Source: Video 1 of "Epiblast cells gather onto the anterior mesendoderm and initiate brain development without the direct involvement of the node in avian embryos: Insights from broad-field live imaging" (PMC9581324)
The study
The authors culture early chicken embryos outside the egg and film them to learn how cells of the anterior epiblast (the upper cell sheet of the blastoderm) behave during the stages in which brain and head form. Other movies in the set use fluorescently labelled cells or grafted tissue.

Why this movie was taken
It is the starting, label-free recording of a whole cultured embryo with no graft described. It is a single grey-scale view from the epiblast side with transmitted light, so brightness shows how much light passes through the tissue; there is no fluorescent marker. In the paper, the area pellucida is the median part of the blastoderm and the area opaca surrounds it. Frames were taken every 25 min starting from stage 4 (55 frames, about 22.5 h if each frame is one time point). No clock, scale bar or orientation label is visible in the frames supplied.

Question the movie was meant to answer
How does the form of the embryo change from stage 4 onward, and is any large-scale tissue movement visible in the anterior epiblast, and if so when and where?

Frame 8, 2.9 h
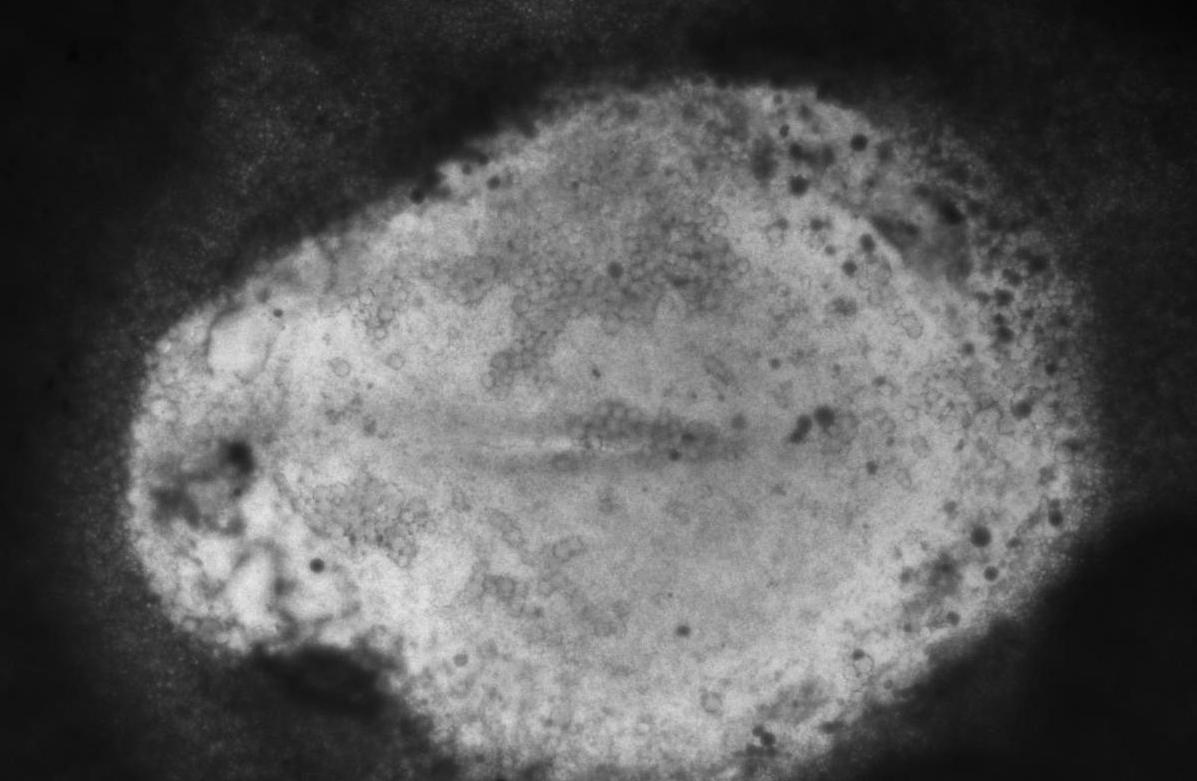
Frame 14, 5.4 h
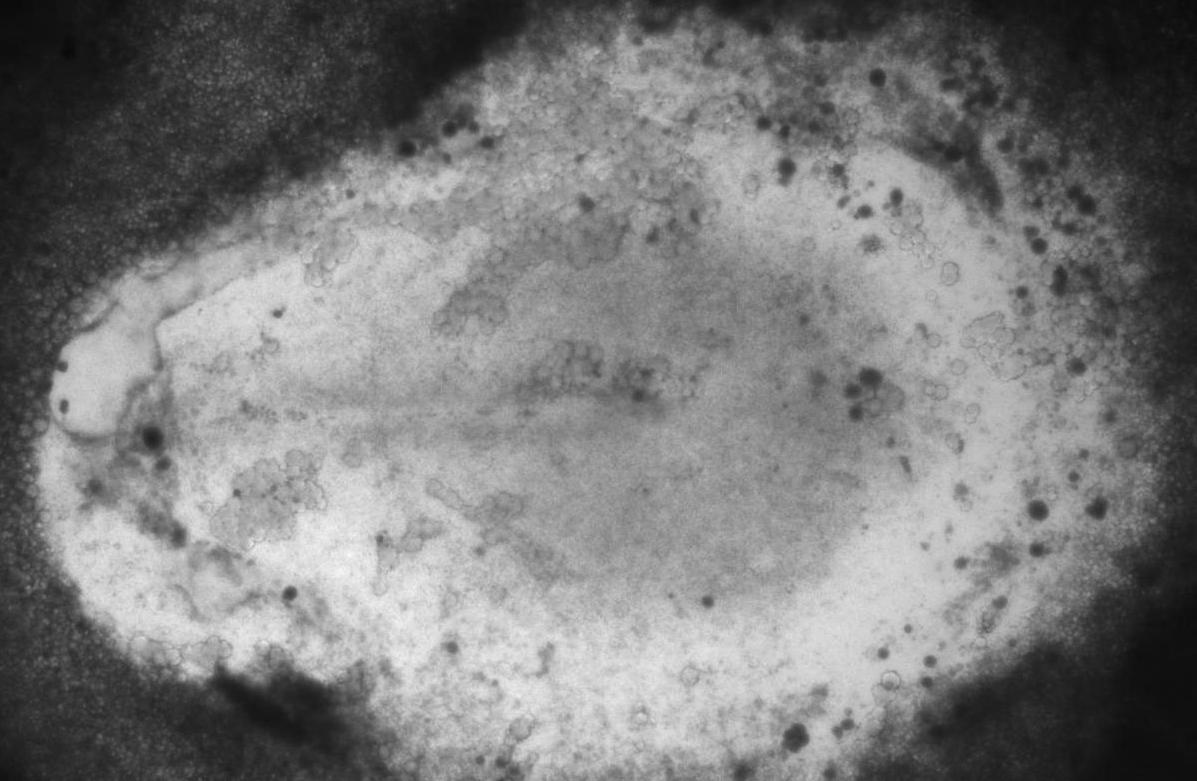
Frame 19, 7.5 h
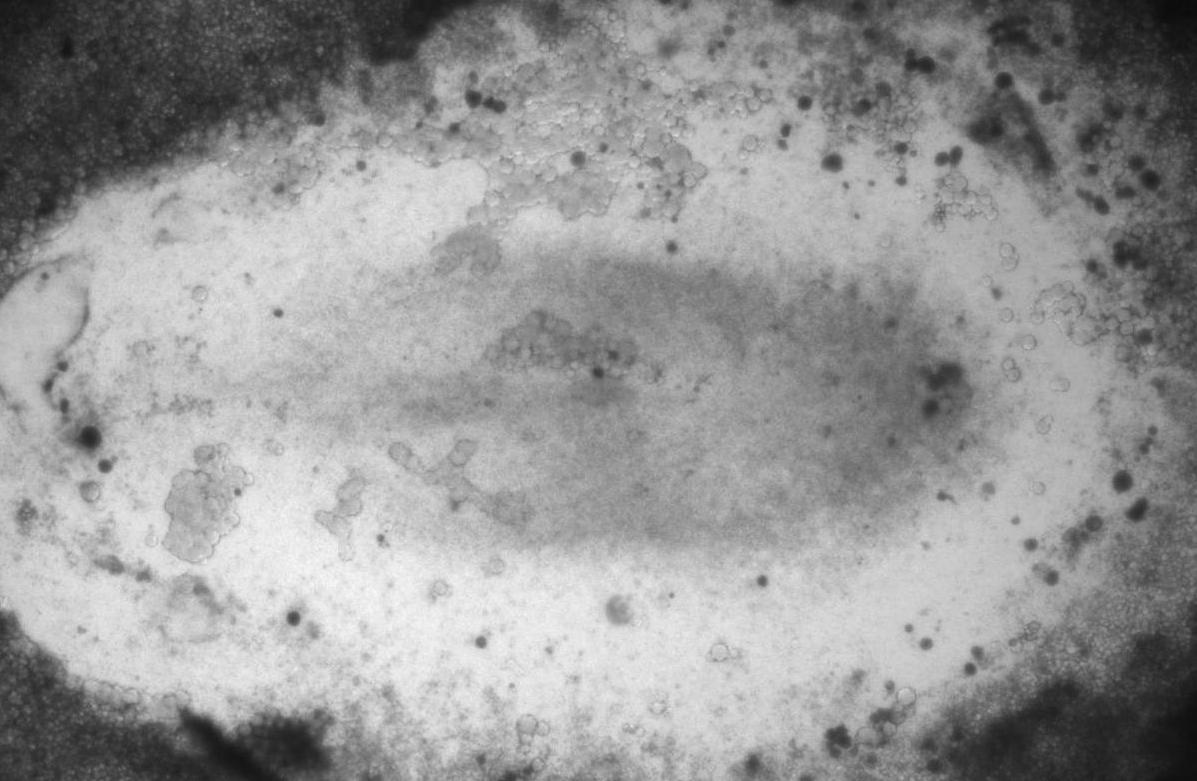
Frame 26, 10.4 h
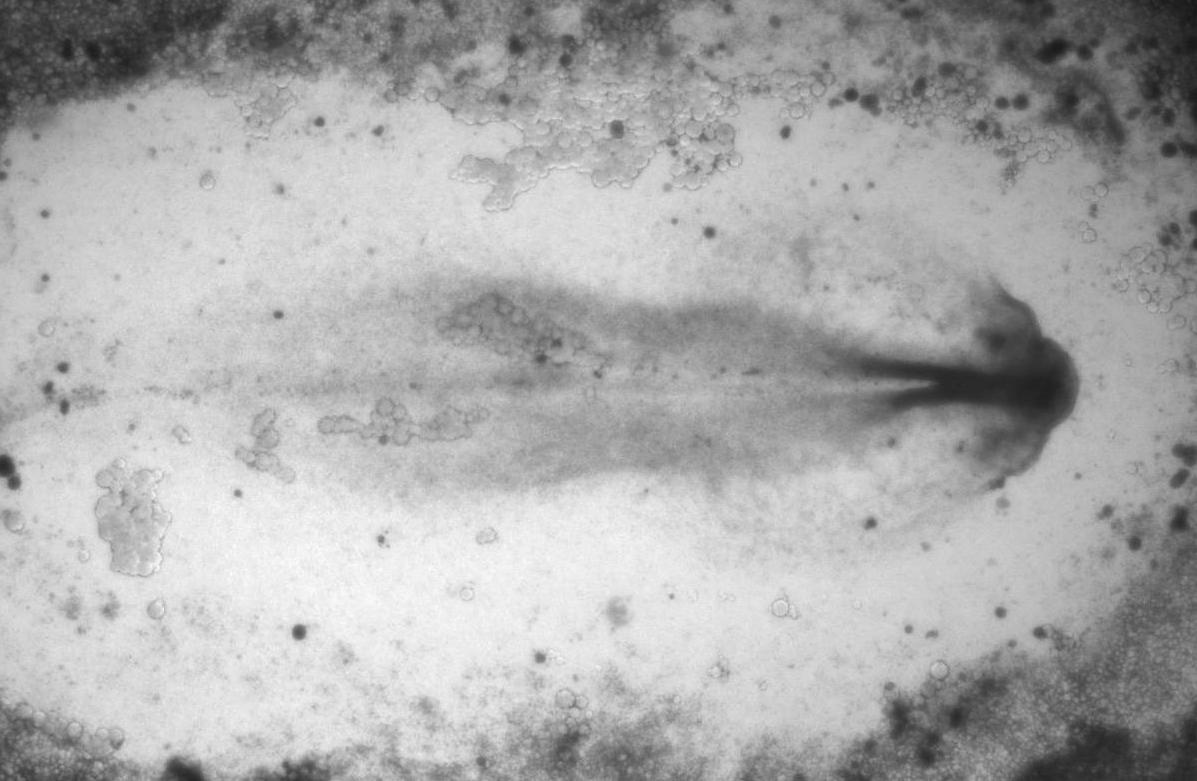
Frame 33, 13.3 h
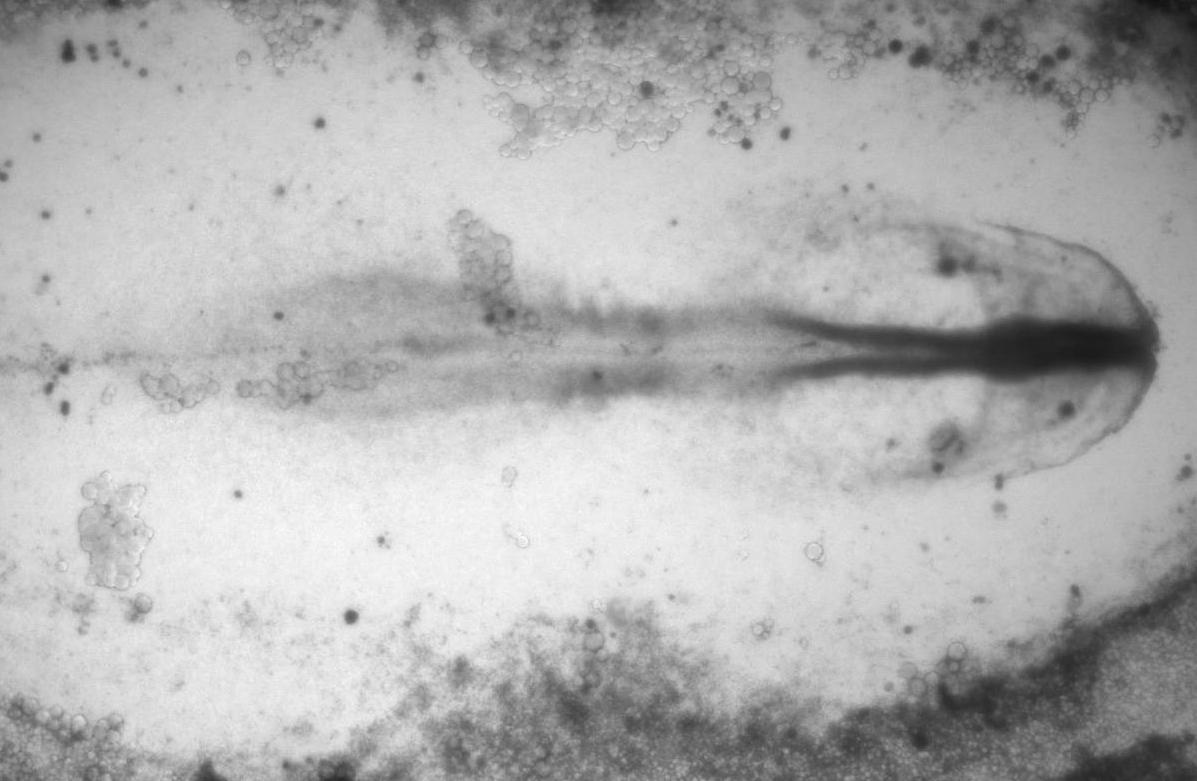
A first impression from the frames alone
The first ridges rise close to the midline, well inside the plate, before its lateral part clears within about an hour. Seen: at 8.3 to 8.8 h two short dense bars flank a pale midline gap just behind the plate's front, while grey plate tissue still extends far lateral to them. By 9.6 to 10.0 h that lateral grey tissue is mostly gone and density is concentrated in the V and the crescent. Known: neural folds normally rise at the lateral edges of the plate. Inference: the bars may first be groove walls, medial bending or deeper tissue such as foregut roof and head mesoderm, with lateral tissue then swept in. Alternatively the broad disc was partly mesoderm and never all neural plate. The notes read the bars as folds without addressing their medial starting position. The order matters because it separates bending that starts at the midline from convergence that drives folding.

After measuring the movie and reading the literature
Paired midline bars appear as brain sheet narrows
In one cultured chick embryo, two dark bars appear beside the front midline while grey tissue still spreads far to each side and is then mostly drawn inwards; this fits ordinary groove formation during the inward movement the authors report, though no sections show which tissue the bars are.

Three tests are missing and cannot be run here: sections through the bars, a neural plate marker, and a second transmitted-light embryo. What the bars are, and what bends the tissue, therefore stays untested.

The first reader saw two short dense bars beside a pale midline with grey tissue far outside them, then loss of that grey. In this one embryo the bars are real: faint at 7.9 h, clear at 8.3-8.8 h, 20-27 px from the midline at 8.3 h, with grey out to about 90 px. The loss is slower than described: lateral density 140 px behind the front falls 42% in 1.25 h and 61% in 2.1 h.

Paired bars recur in 3 of 3 embryos with labelled epiblast, measured in one and judged by eye in two. The lateral clearing does not recur in the glow of Movie 2, where the lateral level stays about constant.

Where does the grey go? At 140 px, central gain nearly matches lateral loss until 10.4 h, and optical flow predicts more than half of the inward shift in each of six edges measured. In Movie 2, 19 of 19 lateral tracks move inwards, but only 5 of 19 end within 35 px of the midline, and 1 of 10 at bar level. Further back, total density falls by over a third, so thinning or another layer also matters. Most lateral cells approach the bars and do not join them in the time tracked.

Are the bars inside the plate? They lie about 100-120 um out in Movie 2 (scale inferred), inside the 200 um limit of the companion paper. But that limit is for stage 6, and tissue has moved in since, so the bars may be nearer the edge than 'well inside' suggests. Groove walls remain the best reading, at about 65%.

The order is mixed. Near the front, about 88% of lateral density is still there when the bars are clear, as the reader said. At 200-260 px, about half has gone before bars form. Narrowing before the bars shows in 5 of 6 side-columns. The movie cannot show that bending starts first and draws tissue in.

The paper reports convergence of this cloudy region, and plate narrowing followed by medial bending is the known amniote sequence. The finding is ordinary apart from one small timing point in one embryo.

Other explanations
1. The bars are at or near the true lateral folds, with most outside tissue already non-neural (about 20%). For: they join the V and closing tube; the shifted plate limit is not far outside them; 9 of 10 lateral tracks at bar level never reach them. Against: bars inside the stated 200 um limit; 1 of 10 tracks reaches the bars; medial OD gains nearly what lateral loses at 140 px.
2. The bars are mainly foregut roof, prechordal tissue or head mesoderm (about 15%). For: they join the head-fold crescent, and transmitted light sums all layers. Against: same form with epiblast-labelled cells in 3 embryos. A contribution is not excluded.
3. The lateral grey was partly mesoderm or thinning tissue that cleared without moving in (likely a minor part; main cause about 20%, overlapping with the others). For: total OD falls 37% along x0=760. Against: 19 of 19 lateral tracks move in; near-balance at 140 px.
4. Midline bending starts first and then drives convergence (about 10%). For: near the front about 88% of the lateral OD is still present when bars are clear, and at x0=840 the upper limit does not move from f17 to f21 (-89, -89). Against: 5 of 6 side-columns narrow in that time by 9-39 px; at 200 and 260 px about half the lateral OD is lost before bars. Cause untested.
5. Illumination, focus or yolk artefact (<3%). Against: per-frame normalisation, paired bars, 3 other embryos.

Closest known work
Nearest: PMC9017232 (opened by keyword), companion study including the Movie 2 embryo. Same: collective epiblast convergence, turning from diagonal to axis-parallel, brain plate limit 200 um at st. 6, label checked in sections. Differs: passages read do not time medial bars against clearing.
PMC7846805 (opened by keyword): zebrafish paper whose introduction gives the amniote sequence: plate narrows by convergent extension, then the medial hinge bends it to a V, forming the groove. Same sequence; differs in species and data.
PMC9823106 (opened by keyword): chick cranial plate thickens fourfold from HH8- (about 13 um) to HH9 (about 52 um); modulus rises with bending. Same tissue, slightly later stages; no front-to-back time course.
PMC7655103 (opened by keyword): mouse midbrain folds rise by lateral apical constriction while midline cells stay flat. Same medial-versus-lateral question; different species.
Left as new: only the onset timing of bars against clearing along the axis, in 1 embryo. Classical avian work by Schoenwolf is a lead from memory, not opened.

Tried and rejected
Movie 2 midline fits in a check jumped to the wrong trough from f34 on at some levels; end positions using them were discarded and refitted with guided lines, keeping the 122 smoothest of 300 tracks. The f18 fit there uses a short, shallow trough, so starting distances may be off by several px. Half-maximum disc width at x=650 jumped between edges on the upper side and was not used. Late upper 10% limits (about -100 px from f27) pick up unrelated lateral density and were not used. Full OD conservation was tested and fails away from 140 px and after about f26. 'Bending precedes convergence everywhere' was tested and disfavoured; it is not excluded next to the front. My first version said narrowing clearly began before the bars on both sides and that the bars lie well inside the plate; both are now narrowed.

